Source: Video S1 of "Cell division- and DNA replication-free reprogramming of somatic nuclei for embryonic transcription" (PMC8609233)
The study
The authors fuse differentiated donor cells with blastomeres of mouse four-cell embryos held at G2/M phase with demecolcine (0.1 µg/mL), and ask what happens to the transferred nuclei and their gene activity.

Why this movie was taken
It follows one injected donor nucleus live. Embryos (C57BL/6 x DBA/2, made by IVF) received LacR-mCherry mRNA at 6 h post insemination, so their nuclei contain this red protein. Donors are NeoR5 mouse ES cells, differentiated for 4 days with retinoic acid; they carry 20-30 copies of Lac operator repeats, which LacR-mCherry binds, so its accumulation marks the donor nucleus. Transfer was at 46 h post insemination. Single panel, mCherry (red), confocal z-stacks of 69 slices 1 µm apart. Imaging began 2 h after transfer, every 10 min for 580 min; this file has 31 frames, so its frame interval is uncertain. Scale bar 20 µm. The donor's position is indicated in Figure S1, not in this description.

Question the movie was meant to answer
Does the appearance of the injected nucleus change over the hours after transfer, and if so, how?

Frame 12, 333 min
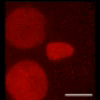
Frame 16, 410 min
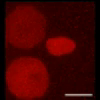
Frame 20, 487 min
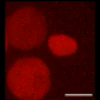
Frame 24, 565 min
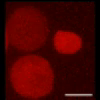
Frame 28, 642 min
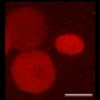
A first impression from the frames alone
LacR-mCherry reverses from falling to rising in the donor only, while the nucleus enlarges. Seen: all three nuclei dim until about 333 min. The donor then brightens slowly, while both large nuclei fade further and level off. Because the donor's outline grows at the same time, its total LacR-mCherry probably rises well beyond the change in brightness. Inference: the donor gains import capacity or binding sites (opened chromatin, exposed operators, new pores) about 3.5 h or more into observation. The hosts share the imaging light but show no rise, so lamp drift is unlikely. A donor-specific move toward better focus is not excluded.

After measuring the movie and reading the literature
Transferred nucleus gains red protein while neighbours dim
In one mouse embryo, a transferred nucleus dimmed and then brightened as it grew while the two visible host nuclei stayed dim, but it had been gaining brightness relative to them since the first frame, so the turn need not mean that anything switched inside it.

This rests on one donor nucleus and two host nuclei in one movie. The decisive tests, three-dimensional totals, measured bleaching and an operator-free donor, cannot be run here, so the cause is untested.

What is seen is clear. The donor, identified by the arrows in Fig. S1C, falls from 140 to 109 grey levels above background by frame 13, then climbs to about 128. Neither host rises: the top goes from 103 to 58 and the bottom from 149 to about 92, where it stays. The donor's change of slope stands when serial correlation is allowed for. Its outline grows by about 40% and its projected total rises 71% from its minimum. Background and scale bar are constant. Matching frames to Fig. S1C by eye places the turn about 2 h into imaging, 4 h after transfer.

What the turn means is less clear. Both hosts fade at the same early rate and flatten near the donor's turn, and the cytoplasm around the donor falls and levels off likewise. Divided by host brightness, the donor was already gaining before the turn with all four references I tried. None shows a significant acceleration there, and both bottom-host references show slowing. The simplest reading is an ongoing relative gain in the donor that shows through once a shared fade, probably bleaching, has run down. Import is its natural route, but that is inference.

Several results limit this. The gain is not strictly constant: it flattens late, and a constant-rate curve overshoots the last frame by 7-10%. The hosts disagree on the later rate, and the top host's edge blurs, suggesting tilt. If bleaching and supply balance, the donor's supply does rise as it swells. A change in the donor at the turn is therefore less favoured, not excluded. Whether uptake precedes swelling is unresolved, because the onset of growth moves between about frames 4 and 14 with the threshold. Fixed donors in Fig. 2C are dimmer than hosts at 2 h and similar at 24 h, which does not support a lasting excess.

Exposed operators are unlikely: there is one small array and no growing spot, though resolution is low.

The paper reports swelling and presumes protein influx, with no intensity trace that I found. Host-made proteins entering transplanted nuclei are known in Xenopus oocytes and in mouse oocytes. What remains new is one brightness time course, of modest interest until the second experiment and the z-stacks are measured.

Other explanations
1. Donor-specific change in import or retention at the turn. For: outline growth is under way by about frames 9-14, and a supply/bleach balance implies rising donor supply. Against: 0 of 4 ratios accelerate significantly. The top-host band ratio leans that way (+0.003 [-0.007, +0.013]). Untested: bleaching rate. About 0.25.
2. Exposed Lac operators. Against: one dot-like array in Figs 2C and S1B; the rise is diffuse, and spot contrast does not grow (37, 29, 32 at frames 1, 13, 31). Resolution of this file may hide the dot, so this is weak. General nonspecific DNA binding is untested. About 0.03 for operators.
3. Depth or tilt. For: the top host's edge broadens from about 4 to 6 px after frame 18 and the bottom host sharpens from 3.5 to about 3. Against: donor edge is constant and does not predict brightness (rho -0.32, p=0.19). True z-position is not available. About 0.13 as main cause; likely inflates the top-host ratio.
4. Rotation or rounding. For: area dips 13% at frames 25-26 and detrended area and brightness anticorrelate (r=-0.64). Against: elasticity only -0.12; the donor remains large in Fig. S1C at 400 and 500 min by eye. Under 0.05 as main cause.
5. Lamp or display drift. Against: constant background and scale bar, and hosts do not rise. Effectively excluded for the donor's rise.

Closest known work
Nearest outside paper opened: PMC4156308 (relevant passages). Somatic nuclei in Xenopus oocytes lose their own factors and take up host-made cherry-H2B and TBP2-cherry over 15-24 h. Same: host-made fluorescent protein accumulates in a transplanted nucleus. Differs: amphibian oocyte, chromatin factors, no intraday turn and no host-nucleus reference in the passages read.
PMC6411884 (opened by keyword): H2B-mCherry assembles on mammoth and elephant nuclei in mouse oocytes soon after transfer (88% and 96% of oocytes), later than on the oocyte's own chromosomes. Same: host-made mCherry fusion taken up by a transferred nucleus, filmed live beside host chromatin. Differs: histone, oocyte, no donor/host intensity time course found.
PMC8609233 (source, opened): swelling and presumed protein influx, no brightness curve.
PMC2877800 (opened by keyword): method, no uptake curve in passages read.
Left as new: only the donor/host brightness time course in an arrested four-cell embryo, for 1 nucleus. Nine searches found no report of it; older non-open work was not reachable.

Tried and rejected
Acceleration of the donor/host ratio at the turn: significant in 0 of 4 references, slowing in 2 of 4. Strictly constant gain: rejected by late flattening. Clear order of uptake before swelling: my earlier reading of a flat outline to frame 13 does not survive changed thresholds, so it is withdrawn; fixed-threshold areas even fall in frames 1-13, as fading would make them do. Focus alone: donor edge constant. Thickness in a sum projection: interior profiles are flat. Display drift: background constant. Operator-spot growth: not seen, weak test at this resolution. Background values 0-50 do not change the sign of any ratio slope. Not testable: which host shares the donor's cytoplasm, 3D totals, bleaching rate.

